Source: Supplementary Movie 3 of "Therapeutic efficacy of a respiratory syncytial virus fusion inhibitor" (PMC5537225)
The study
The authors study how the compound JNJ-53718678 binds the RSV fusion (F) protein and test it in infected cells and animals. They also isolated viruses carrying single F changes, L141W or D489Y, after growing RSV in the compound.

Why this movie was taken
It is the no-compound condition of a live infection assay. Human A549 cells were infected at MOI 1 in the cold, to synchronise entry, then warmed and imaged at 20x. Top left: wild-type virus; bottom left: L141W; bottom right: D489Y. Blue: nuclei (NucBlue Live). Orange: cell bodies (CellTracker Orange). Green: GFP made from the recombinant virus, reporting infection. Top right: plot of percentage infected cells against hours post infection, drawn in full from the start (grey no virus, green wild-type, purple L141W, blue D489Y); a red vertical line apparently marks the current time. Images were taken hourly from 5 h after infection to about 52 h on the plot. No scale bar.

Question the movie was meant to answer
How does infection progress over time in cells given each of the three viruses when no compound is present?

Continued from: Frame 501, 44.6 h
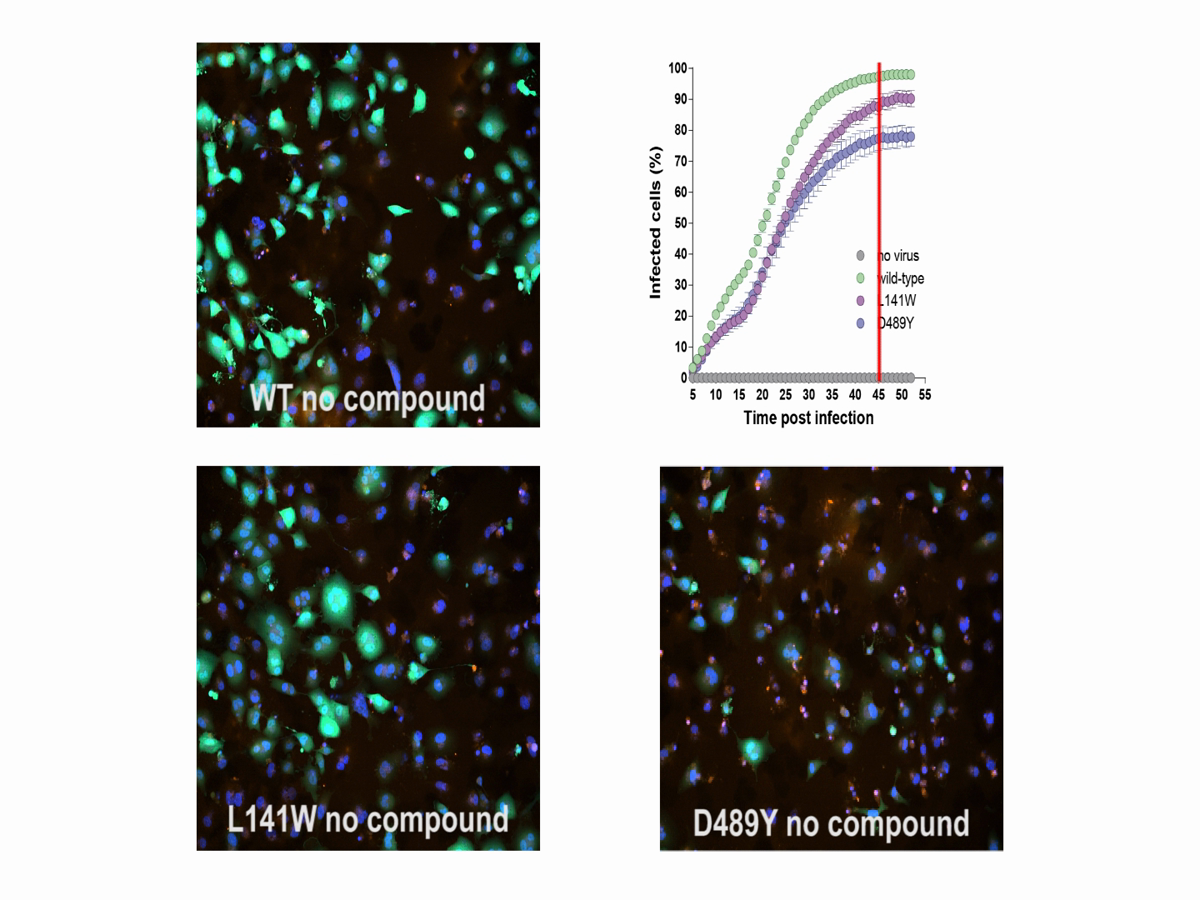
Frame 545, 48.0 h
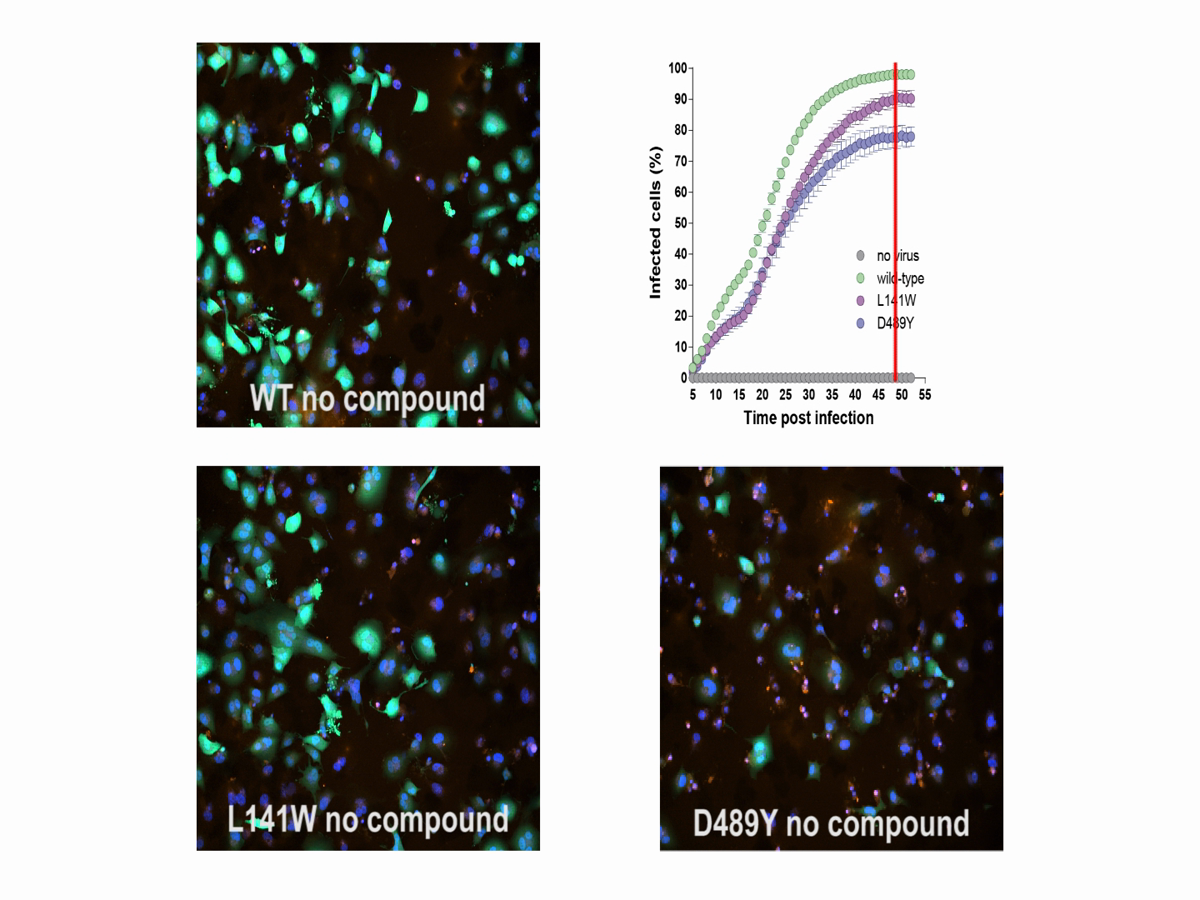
L141W F is still merging cells late in infection, even as earlier fused cells are lost. The dim multinucleate body that formed at about 44 h stays alive: it spreads into a broad, angular shape, and from 46 h a GFP-filled bridge joins it to a neighbour with two nuclei. By 48 h that pair lies in a side extension of the same body, so fusion has probably just been completed. The contracted cell with the nuclear ring stays round and bright until about 46.9 h, then is gone by 48 h, with a small ragged GFP-positive body nearby. This supports my suspicion that rounding precedes detachment or death. A bright cell lower down also becomes ragged.

In the wild-type gap, one GFP-positive cell shrinks to a ragged remnant, while another remains spindle-shaped. D489Y cells reshape least and stay mostly dim, but a few near its edges also shrink to small bright remnants, and many small condensed bodies now lie among them, marking cells lost earlier.

By the marker, near 49 h, all three curves are almost flat: wild-type about 98%, L141W 90% and D489Y 78%. New infections probably now barely outpace, or merely balance, losses among counted cells, so a plateau need not mean spread has stopped.

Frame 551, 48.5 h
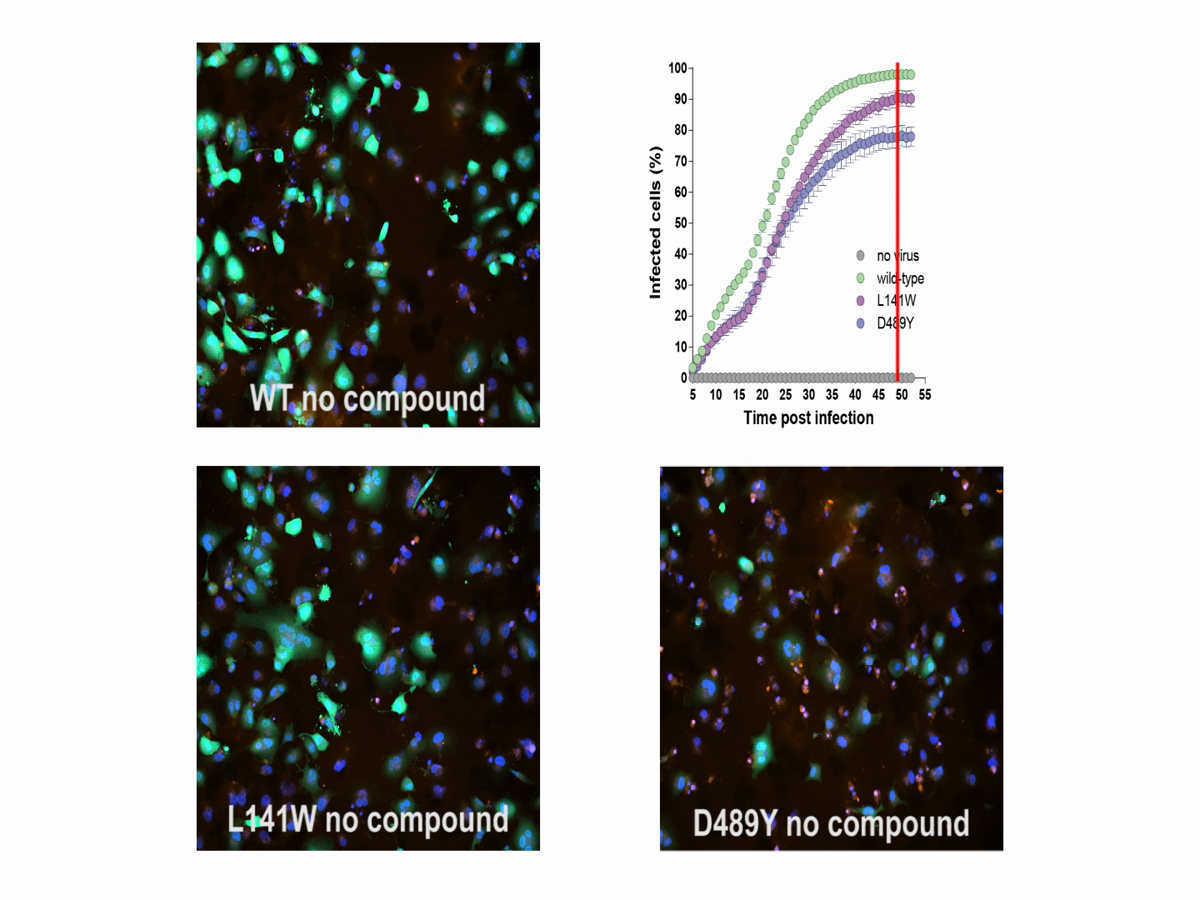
The L141W syncytium completes its latest fusion and draws its nuclei together. In this new hourly exposure, the side extension that held the two nuclei from the merged neighbour has shortened, and those nuclei now join the central group, making about eight in the same dim GFP-filled cytoplasm. That supports a continuous shared cell rather than overlapping neighbours. Cytoskeletal pulling probably gathers the nuclei, and the body's footprint shrinks by about a tenth, which could also be an early step towards the collapse seen in other fused cells.

Just above it, a ragged GFP-positive cell has become a compact, spiky ball, suggesting lost adhesion, and a nearby rounded cell has become notched. In the wild-type well, the spindle-shaped cell in the gap is now a shorter rod and several crowded cells have narrowed into strips, so many heavily infected cells appear to be retracting.

D489Y cells stay mostly dim with little remodelling. The curves remain flat just past 49 h, so cell damage continues while the infected percentage barely changes.

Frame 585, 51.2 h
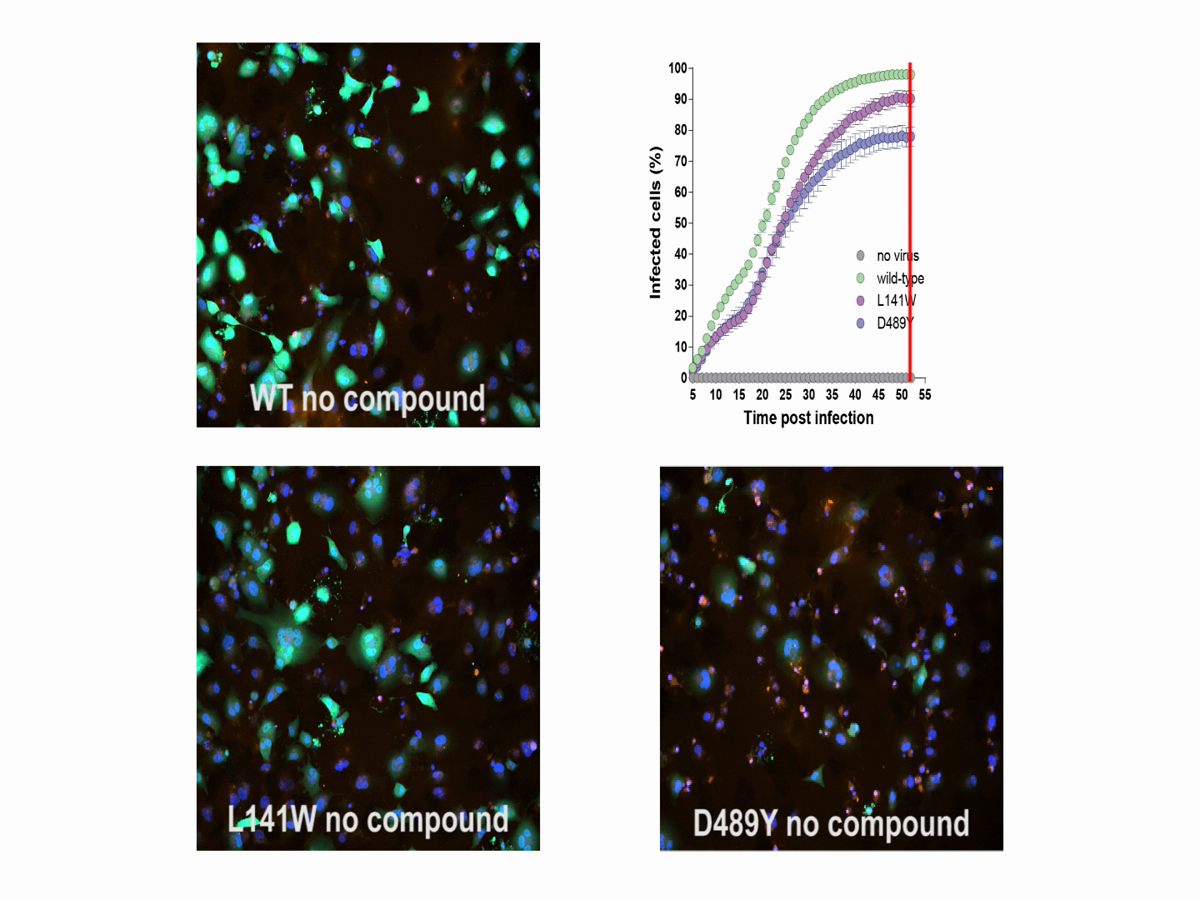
Cells keep both fusing and breaking down while the infected percentage stays flat. In the wild-type gap, a bright GFP-filled cell and the dimmer neighbour touching it become one evenly filled body by 50 h, with several nuclei by 51 h, so wild-type F is also still merging cells. In D489Y, a bright GFP-filled cell low in the well becomes a ragged ball between about 49.0 and 49.9 h and then small fragments. In L141W, the spiky ball has scattered into droplets, supporting its reading as a dying cell, and a cell with grouped nuclei just above the syncytium is reduced to a small remnant. The wild-type strips become ragged bodies joined by a thin strand, probably a retraction fibre.

Not every shape change is terminal. The wild-type rod in the gap re-spreads into a pointed cell with processes, so my reading of it as retracting damage was too strong, and the notched L141W cell fills out and spreads again. The L141W syncytium keeps its clustered nuclei and a trailing extension, so its contraction has not yet led to collapse.

The curves end near 98% for wild-type, 90% for L141W and 78% for D489Y. Both mutants started slower and at the same pace as each other, and only later did D489Y fall behind, so its extra cost probably lies in progeny output, spread between cells or survival of infected cells rather than in first entry.

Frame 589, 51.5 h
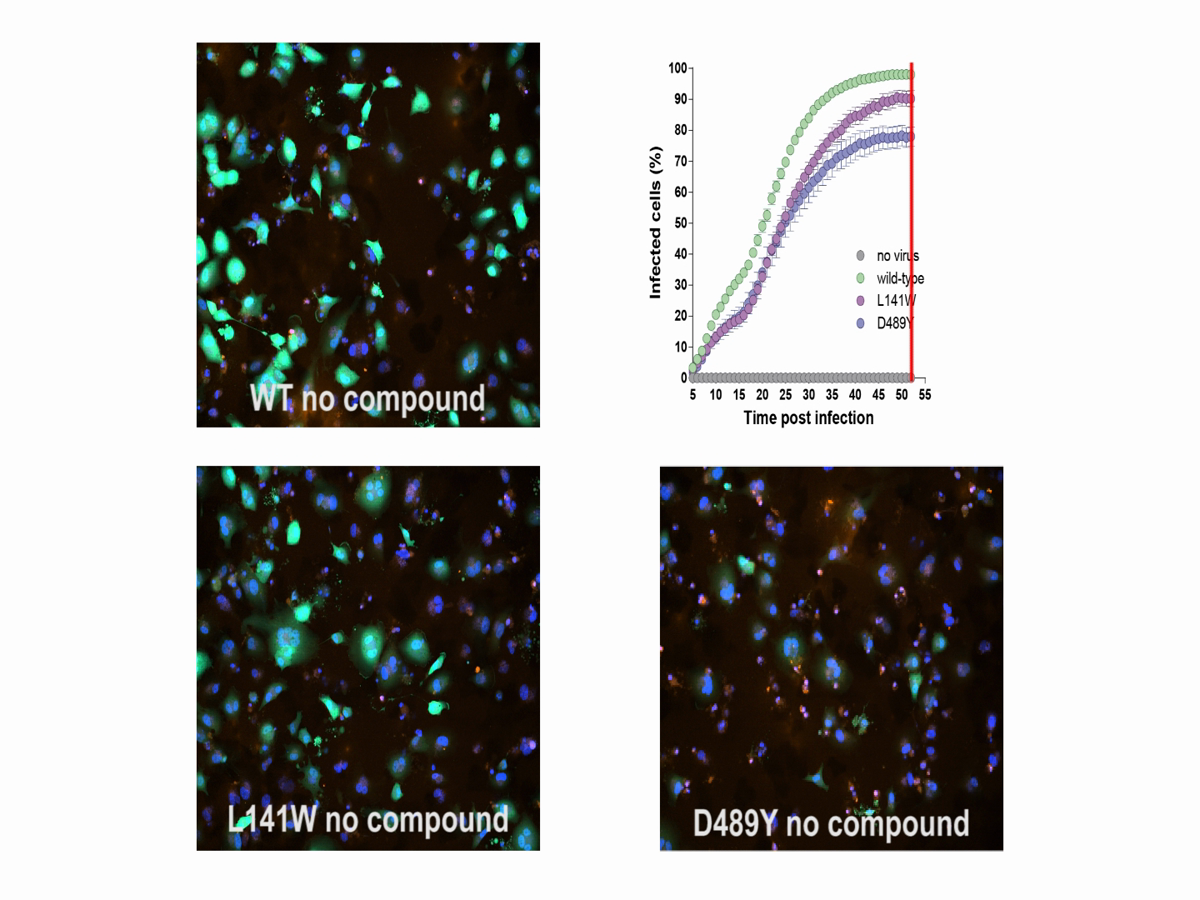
In this last hourly exposure, infected cells are still being lost in all three wells, although the infected percentage has stopped rising. In the wild-type gap, the body made by fusion at about 50 h, rounded an hour ago, shrinks to a small, ragged, intense remnant, so this syncytium lasted only about two hours. That fits the idea that fused cells are fragile, although viral load could also have killed it. An L141W spindle cell also contracts into a jagged remnant. In D489Y, one GFP-positive cell near the upper edge dwindles and another lower down becomes ragged, so poorer spread does not spare the cells it infects.

The L141W syncytium has drawn in its extension around its clustered nuclei, and a rosette-like multinucleate cell above it stays intact, so L141W-infected cells can survive for a while after fusion.

The plot finishes at about 98, 90 and 78%, yet total GFP in these fields has fallen since about 45 to 46 h, by roughly a sixth with wild-type and over a quarter with each mutant. The percentages are fractions of counted cells, so the flat curves probably hide continuing loss, though bleaching could add to the fall. They show both F changes slow infection without compound, D489Y most.

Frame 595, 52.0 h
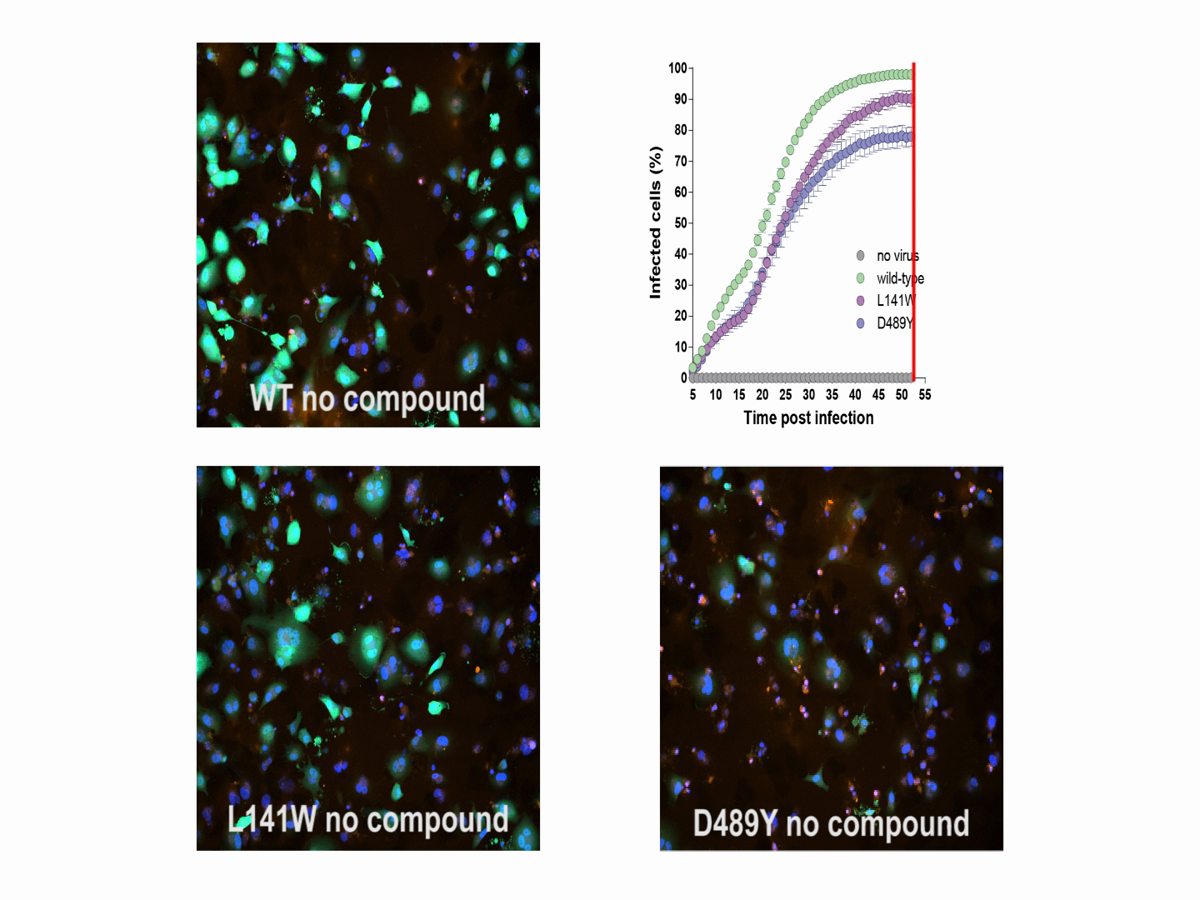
The infected cells show no visible change in any well: the L141W syncytium and the rosette-like cell above it, the ragged wild-type remnants and the dim D489Y cells all keep their outlines. This is the last hourly exposure still on screen, so it says nothing about whether the fused cells survive. The plot's marker has passed the final points, which stay near 98, 90 and 78%, with the uninfected control at zero throughout, so the scored GFP depends on virus.

Taken as a whole, the two mutant curves overlap until about 25 h, so their first-round infection was similar. D489Y's later shortfall more likely reflects fewer infectious progeny, weaker spread or earlier death of its infected cells, which was seen from about 29 h. These images cannot separate those causes.

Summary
RSV F fuses the viral and A549 membranes, the viral polymerase expresses the genome in the cytoplasm, and GFP reports that expression hours later. From 5 to about 12 h the cells crawled without clear GFP, although the plot already counted some as infected. GFP then emerged in scattered single cells, as expected for inoculum infections. By about 16 h wild-type led, near 33% against 20% for both mutants.

All curves steepened from 16 to 17 h, probably as progeny began a second round. D489Y fell behind L141W from about 25 h, leaving them near 64% and 70% by 30.8 h. All three viruses made multinucleate cells: a D489Y rosette assembled by 21 h and broke up by 25 h, wild-type rosettes lasted from the late twenties to about 39 h, and L141W and D489Y bodies formed by merging neighbours at 35 to 38 h. Bright D489Y cells were already being lost from about 29 h, so that field's GFP levelled off. From about 39 h, infected cells increasingly collapsed in every well. The percentages plateaued near 98, 90 and 78% despite this loss, because they are fractions of counted cells.

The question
Infection progresses with all three viruses: fastest with wild-type, slower with L141W, and slowest with D489Y after about 25 h. The plot answers this clearly; the cells support it only partly. The 7.8 h frame shows the lag, 30.8 h the separation of the mutants, and 44.6 and 52.0 h the plateaus, with D489Y cells dimmest. No virus stays at zero.

Why the mutants lag is not settled. The early gap could reflect poorer entry or a lower effective dose. D489Y's later shortfall could reflect fewer progeny, weaker spread or earlier death of infected cells. Many counted cells look dark here, so these single fields cannot replace the counts: by a simple GFP threshold only about a quarter of nuclei in the D489Y field ever look positive. In the paired movie with 10 µM compound the order reverses, to about 53% for D489Y, 41% for L141W and 5% for wild-type, so D489Y pays most without compound and gains most with it.

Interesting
First, D489Y F still fuses cells: one thin body of about eight nuclei formed by 38 h and retracted as a unit an hour later. Its slower spread therefore need not mean that its F cannot fuse. I am confident of the fusion, not of its efficiency, because infection levels and cell contacts differ between wells. Express each F alone, match its surface level, and measure cell-cell fusion.

Second, D489Y cells were about as bright as the others at 23 h and looked dim only later, after bright ones collapsed. Early death, rather than weak viral expression alone, may therefore hold this virus back; interferon protecting neighbours is another possibility. Nuclei in that field also fell by about a quarter after 32 h, while the nearly uninfected wild-type well of the compound movie showed no such fall. Follow GFP and membrane integrity cell by cell at matched infectious dose, then block death or JAK signalling and see whether the plateau rises.

Third, infected cells had opposite fates that began alike. Two GFP-filled wild-type cells stayed round for three to four hours and then divided, whereas other rounded or fused cells collapsed within one or two hourly exposures. I am confident of both outcomes, not of the mode of death or of whether virus slows mitosis. Image every few minutes with chromatin, caspase and membrane-integrity reporters, with and without a fusion inhibitor added after entry.

